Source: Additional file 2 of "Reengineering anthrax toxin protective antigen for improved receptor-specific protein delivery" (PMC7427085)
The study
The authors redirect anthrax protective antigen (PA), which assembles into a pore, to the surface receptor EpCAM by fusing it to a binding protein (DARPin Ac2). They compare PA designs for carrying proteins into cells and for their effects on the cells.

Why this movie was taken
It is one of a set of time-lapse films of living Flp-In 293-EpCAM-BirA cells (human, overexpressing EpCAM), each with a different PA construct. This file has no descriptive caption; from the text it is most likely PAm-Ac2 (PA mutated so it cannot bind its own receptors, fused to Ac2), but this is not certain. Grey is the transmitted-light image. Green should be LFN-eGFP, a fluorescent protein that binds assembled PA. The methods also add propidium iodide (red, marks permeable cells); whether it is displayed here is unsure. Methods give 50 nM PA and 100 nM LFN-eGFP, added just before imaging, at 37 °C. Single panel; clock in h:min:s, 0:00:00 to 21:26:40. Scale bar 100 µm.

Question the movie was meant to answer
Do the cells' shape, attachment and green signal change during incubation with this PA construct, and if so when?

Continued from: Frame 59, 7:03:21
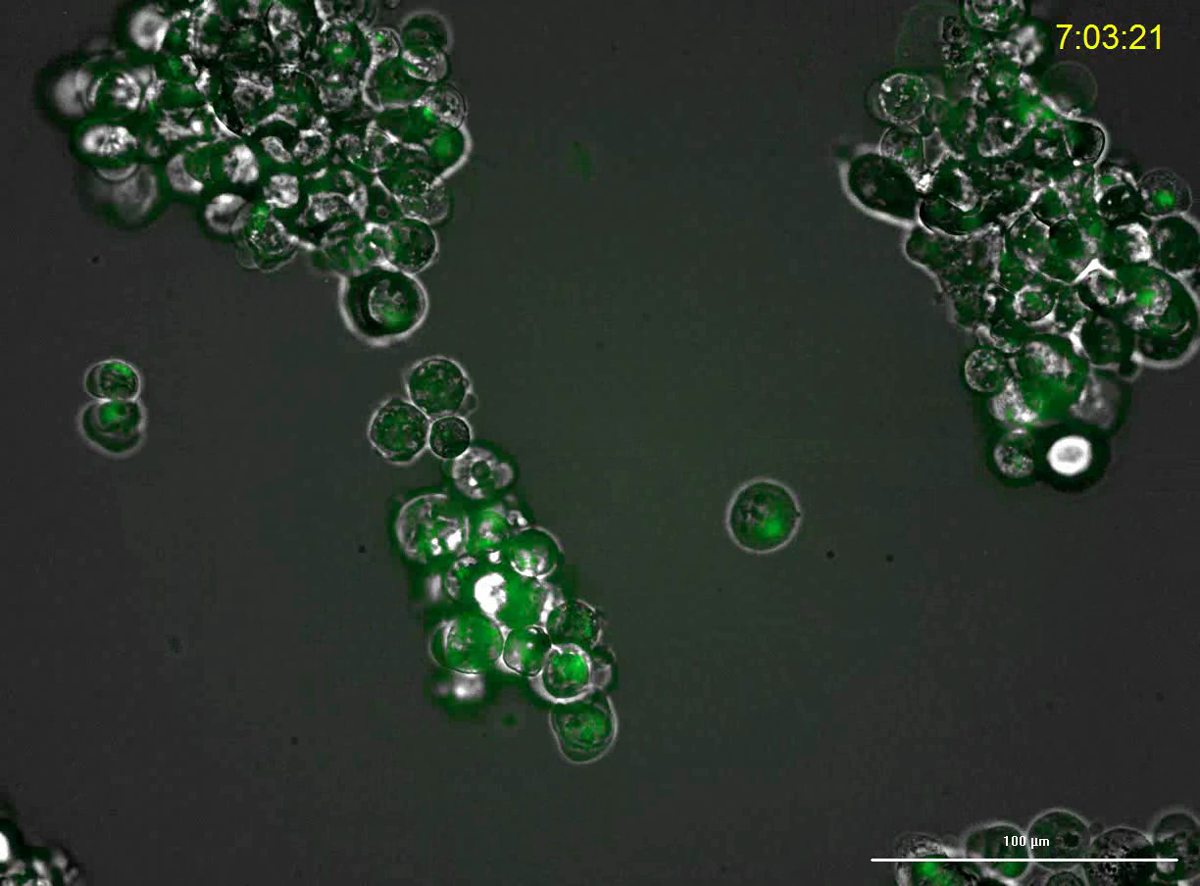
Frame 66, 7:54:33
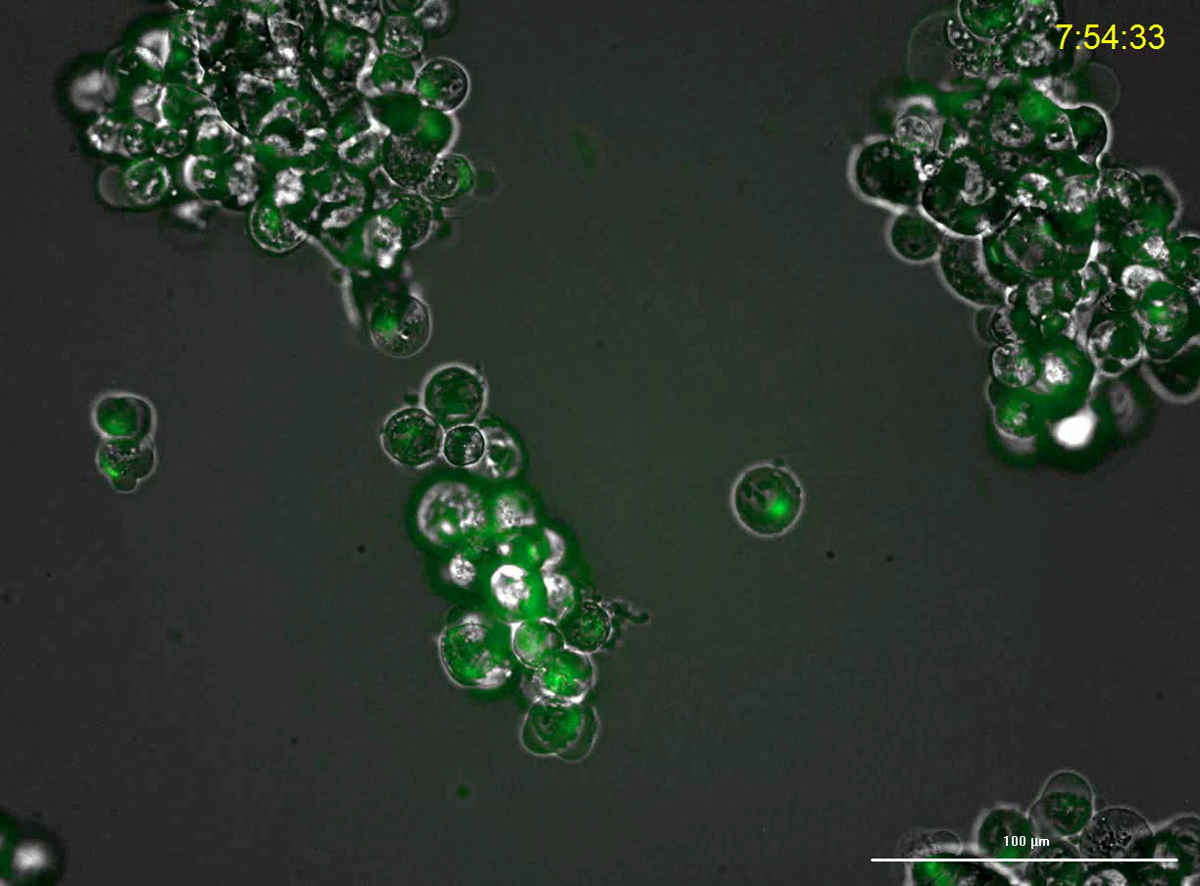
The cells are now failing at their last anchored edges, while cell-cell adhesion still holds and cortices stay active. On the right-hand island's inner edge, a low, ragged stretch gives way between 7:17 and 7:32 to a round cell and a broad smooth bulge that then barely changes, suggesting release followed by ballooning. At the tip of the upper-left cluster, the rounded cell slides off the low body beneath it from 7:47, leaving that body stretched like a neck between it and the cluster, so the link is under tension. The isolated round cell shifts slightly at 7:54, with a small new bleb, so its tether is probably loosening.

The triplet and the neighbouring clump cell rearrange without parting, favouring real adhesion over simple overlap. The floating pair turns and reblebs, still joined. One lower-clump cell puts out irregular, beaded projections, clearest at 7:54; these resemble protrusions of apoptotic cells, but membrane tubes from damage would fit too.

LFN-eGFP stays patchy, so cytosolic delivery remains unproven.

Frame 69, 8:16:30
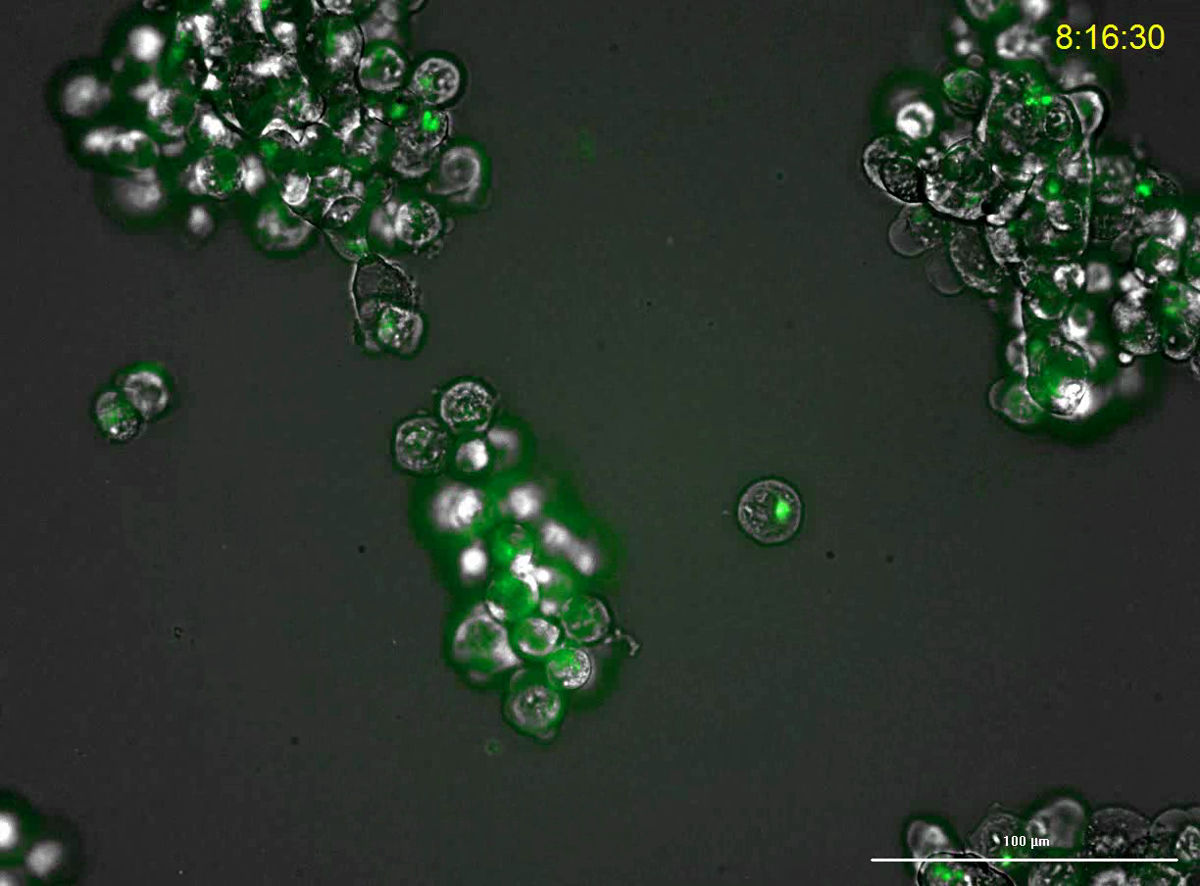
The cells now show LFN-eGFP gathered into compact bodies, probably clustered endosomes or lysosomes. In the isolated round cell the off-centre patch resolves into one dense spot, and small bright foci appear in both large clusters at 8:16. The whole field changes focus at that step, so this reveals stored cargo rather than a burst of uptake, and cytosolic delivery remains unproven.

The same plane shows that adhesion loss is incomplete: the narrow neck below the upper-left cluster is a tented, angular cell body still holding its rounded neighbour, probably with some anchorage, and the right-hand island keeps a long, straight edge.

Injury continues elsewhere. On the upper-left cluster's outer edge, one cell inflates a large clear balloon by 8:09; its later fate is obscured by focus. The isolated cell's small bleb is gone by 8:01, while the floating pair turns but stays joined. The lower clump's beaded projection disappears and reappears as the clump shifts, so it probably persists.

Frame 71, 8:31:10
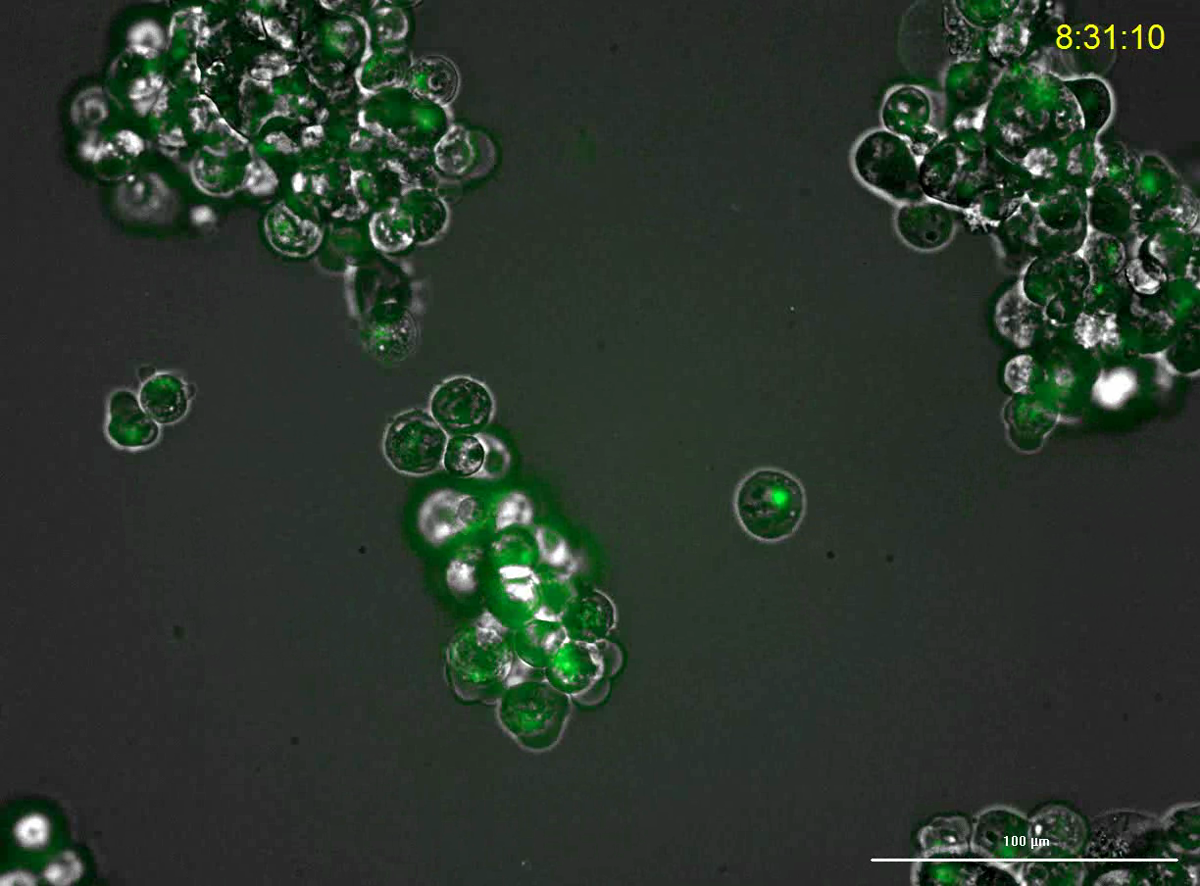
The detached cells are still cycling their cortices, even in isolation. The lone round cell is smooth at 8:16, carries a cluster of clear blebs along one side at 8:23, and is smooth again by 8:31 without leaving its place. Such quick reversal fits actomyosin-driven blebbing with cortical repair, so the cell probably still makes ATP, although blebs rotating out of view or pinching off cannot be excluded. By contrast, the large thin-walled balloon beside granular remnants atop the right-hand island barely changes between 8:23 and 8:31, as expected of passive swelling.

The floating pair turns and changes outline but stays joined. The lower clump loses sight of its beaded projection and shows smooth, clear blebs on that side, so I am less sure the projection persists.

The focal plane has shifted: the tented cell blurs while many rounded cells sharpen, consistent with it lying lower, nearer the dish. The right-hand island now looks rounder, but this could be focus rather than release. The isolated cell's compact LFN-eGFP body remains, giving no evidence of cytosolic release.

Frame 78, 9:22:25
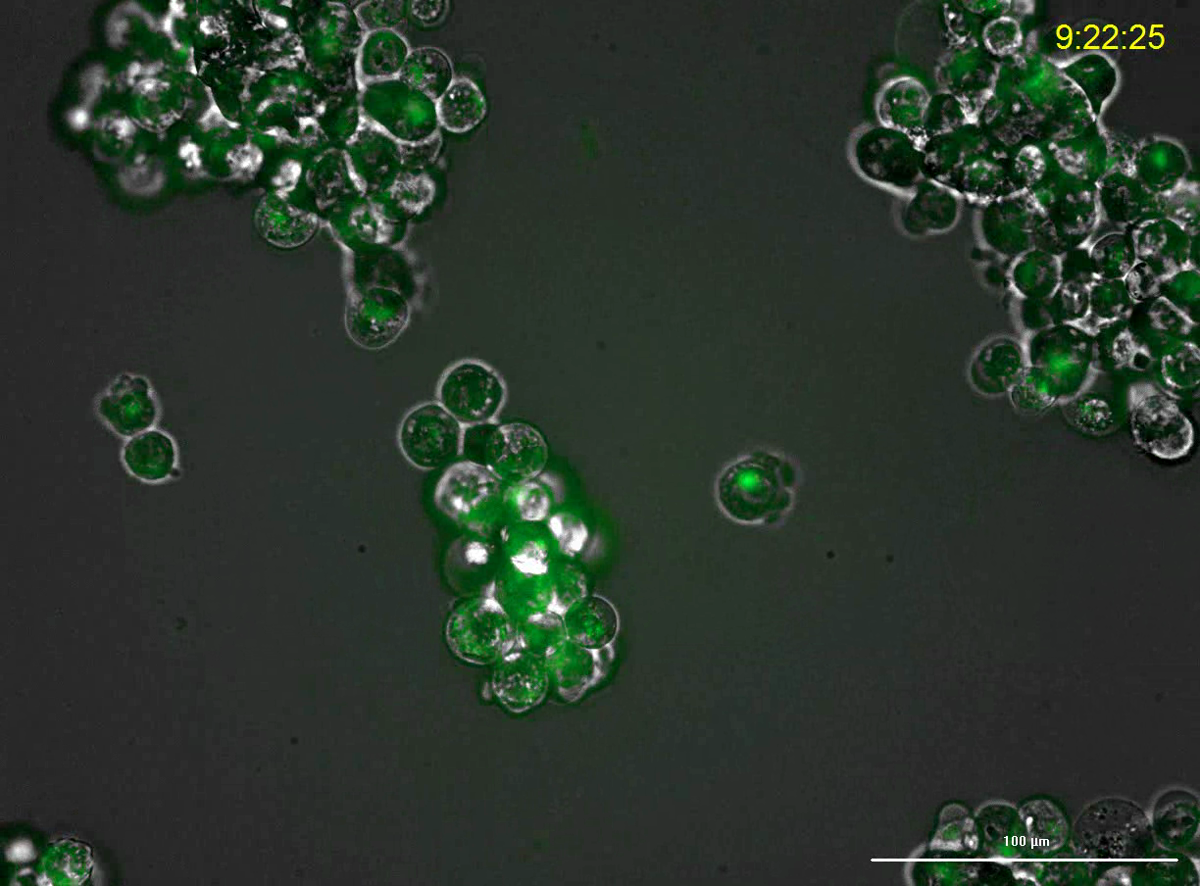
The right-hand island is losing more of its anchored margin while its cells still hold together. Its lower inner edge is drawn smooth and taut again from 8:38 to 9:07, so its rounder look at 8:31 was probably a focus effect. By 9:15 this edge is knobbly, with a chain of small lobes pushed out along it and a round cell standing proud near the foot. This fits adhesions failing under residual tension and blebs forming as the cortex recoils. The raised cell at the foot comes into focus by 9:00, so the island has probably also settled or tilted.

The isolated cell repeatedly remodels its cortex: one thin balloon at 8:38, many blebs and an elongated body at 8:45, a broad cap at 9:07, then a new cluster at 9:22. This strengthens the case for active blebbing, although some swelling may contribute. Its LFN-eGFP body stays compact through 9:15; the broader signal at 9:22 coincides with a blurrier cell, so it does not establish cytosolic release.

The floating pair turns and reblebs, still joined. The tented cell still carries its rounded neighbour.

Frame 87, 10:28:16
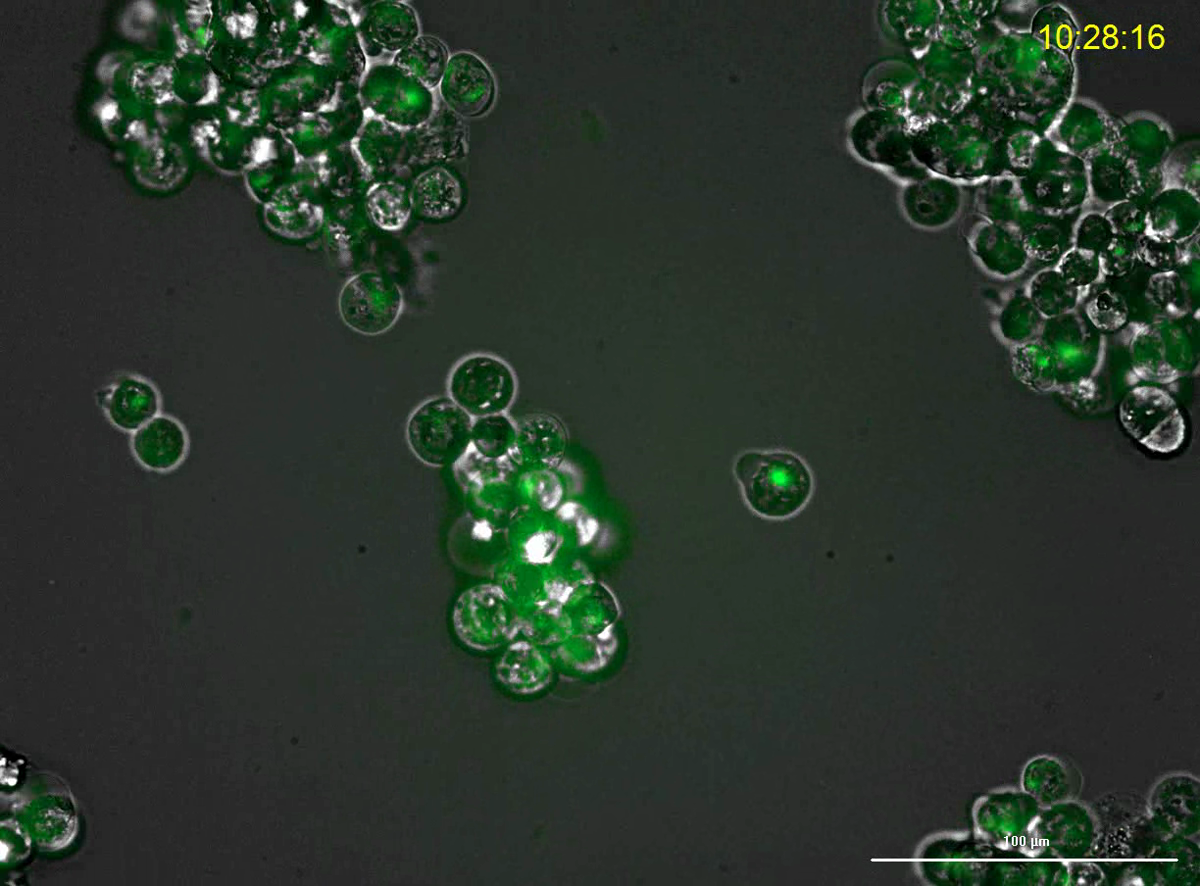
The isolated cell is now driving single blebs from one part of its cortex after another. Its bleb cluster resolves to mainly one lobe by 9:44, and a lobe then appears on the opposite side, the top, the bottom and finally the upper left by 10:28. The compact LFN-eGFP body stays in roughly the same off-centre place, so simple rotation of the cell is unlikely. Probably blebs form at successive weak spots or travel around the cortex, using actomyosin and ATP. The cargo remains concentrated, with no visible sign of cytosolic release.

Anchorage declines unevenly. A round cell beside the right-hand island's foot is lost from its place between 9:29 and 9:44, having detached, moved out of focus or been drawn in, while the arc under the island's upper lobe stays taut. By 10:28 the tented cell has lost its sharp, stretched edges, probably slackening, though focus contributes; its rounded neighbour remains. The floating pair and lower clump stay joined.

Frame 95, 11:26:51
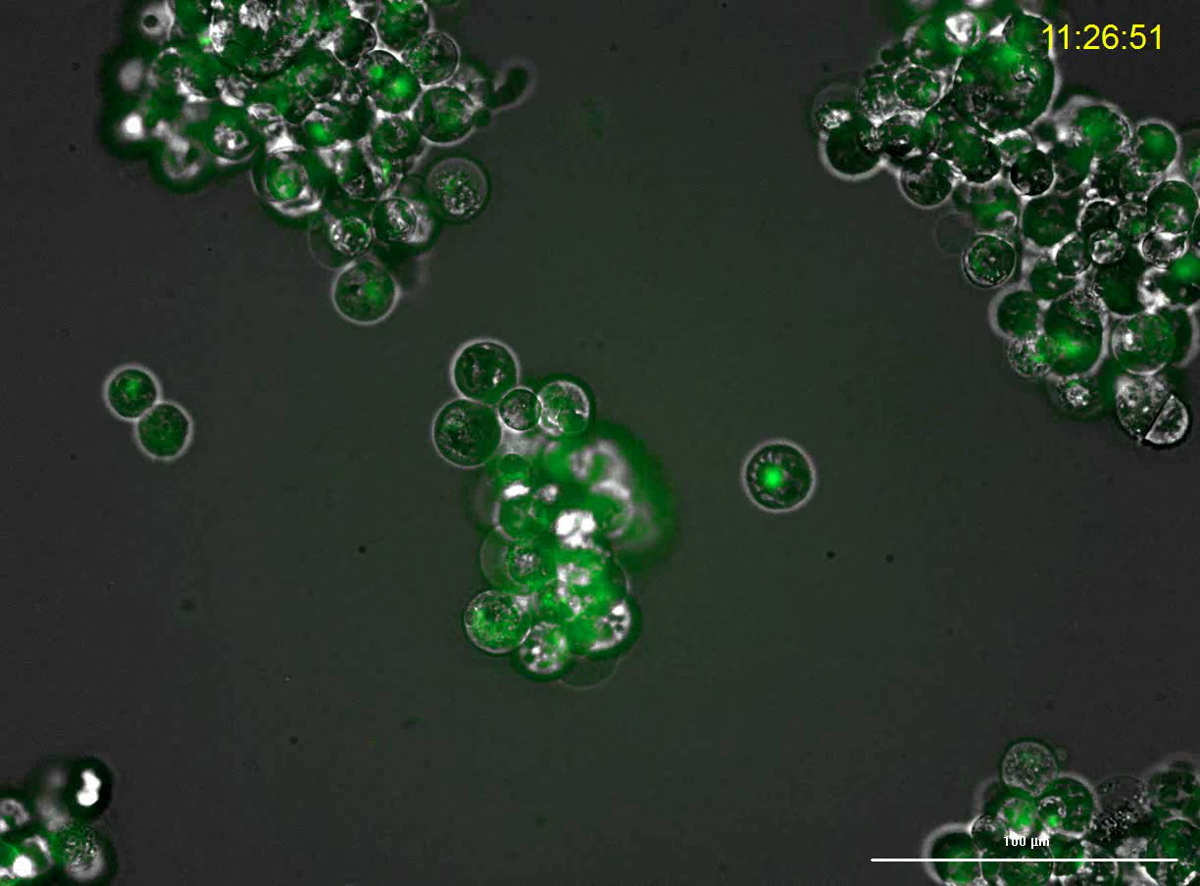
The cells are diverging: some cortices are quietening while other cells swell. The isolated cell still bears lobes at 10:35 and 10:42, is smooth at 10:50, raises small bulges at two different sites at 11:04 and 11:12, and is smooth again at 11:19 to 11:26. Its blebs are smaller and less constant than an hour ago, but it has not stopped. The floating pair has been smooth since about 11:05. Their cortices may be recovering, or may be losing the ATP and tension needed for blebbing; shape alone cannot decide. The isolated cell's LFN-eGFP remains one compact body, with no visible cytosolic spread.

On the upper-left cluster's lower edge, a granular cell raises a clear balloon by 10:57. By 11:19 a wide, thin envelope surrounds its contents, fitting osmotic swelling and membrane-cortex separation. A cell higher on that edge has a lobed tube by 11:26, possibly an apoptotic protrusion or damaged membrane.

The right-hand island's taut arc, still present at 10:50, breaks into round cells by 11:26, so another anchored margin has probably failed. The tented cell's gap to the cluster shortens, consistent with recoil or settling. Cell-cell contacts still hold.

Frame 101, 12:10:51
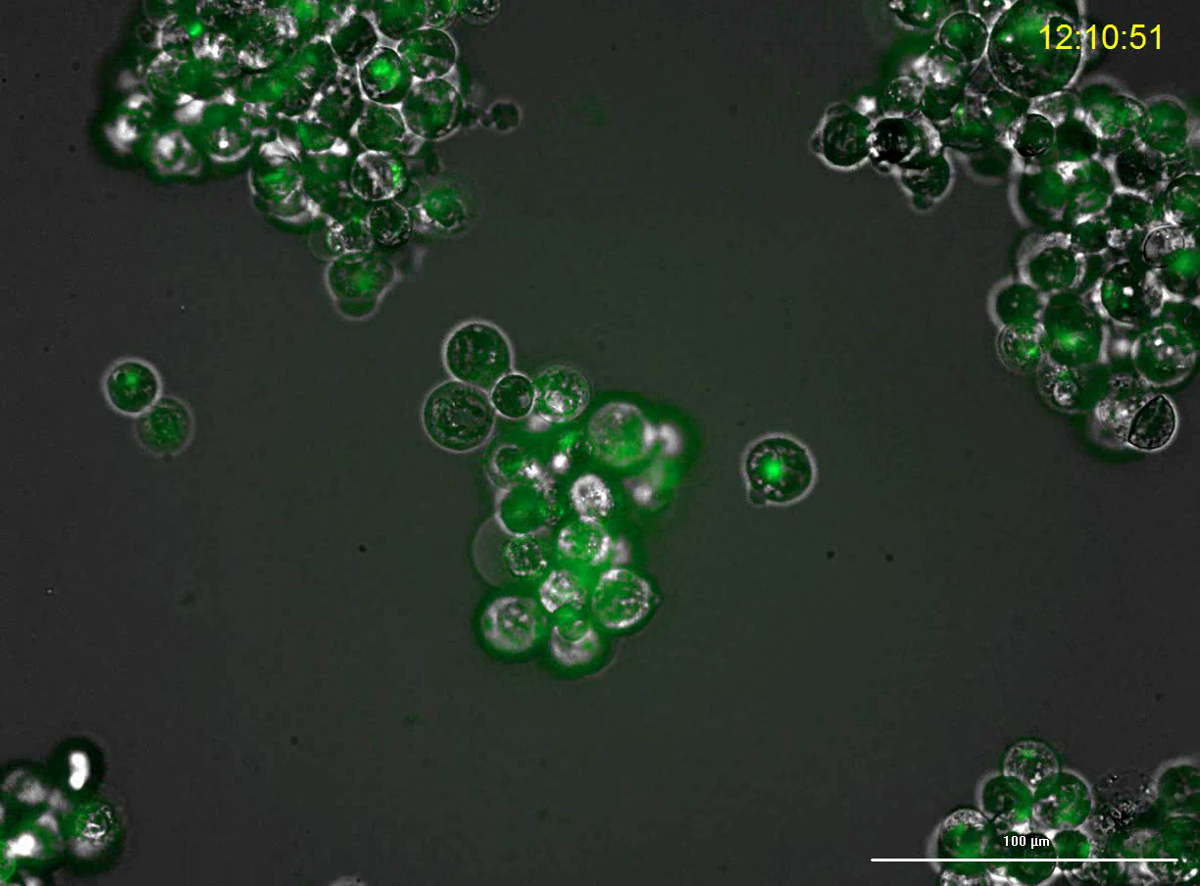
Two damaged cells now appear to lose their membrane barrier. On the upper-left cluster's lower edge, the thin envelope around the granular cell fades from 11:48 and is gone by 12:03, leaving a bare granular remnant. The outer cell of the floating pair loses its refractile rim between 11:56 and 12:10, and its granular contents lie inside a faint, wide outline, while its partner stays sharp in the same plane, so focus is not the cause. Lysis or severe leak, with loss of the cytosol's optical density, fits best.

The isolated cell has resumed clear blebbing after only a short smooth spell. It raises a balloon at 11:34, a lobe on the opposite side by 11:41, then small blebs at changing sites through 12:10. It stays in place and its LFN-eGFP remains compact, supporting actomyosin activity with cortical repair rather than rotation or cargo release.

The right-hand island keeps compacting: a round cell on its inner edge moves in by 11:34, and the notch below the upper arm deepens, as expected if cell-cell adhesion and residual contractility outweigh anchorage. At the foot, two cells keep a flat shared contact. On the upper-left cluster, the lobed tube becomes a small round body on a beaded link, fitting apoptotic fragmentation or a pearling membrane tube.

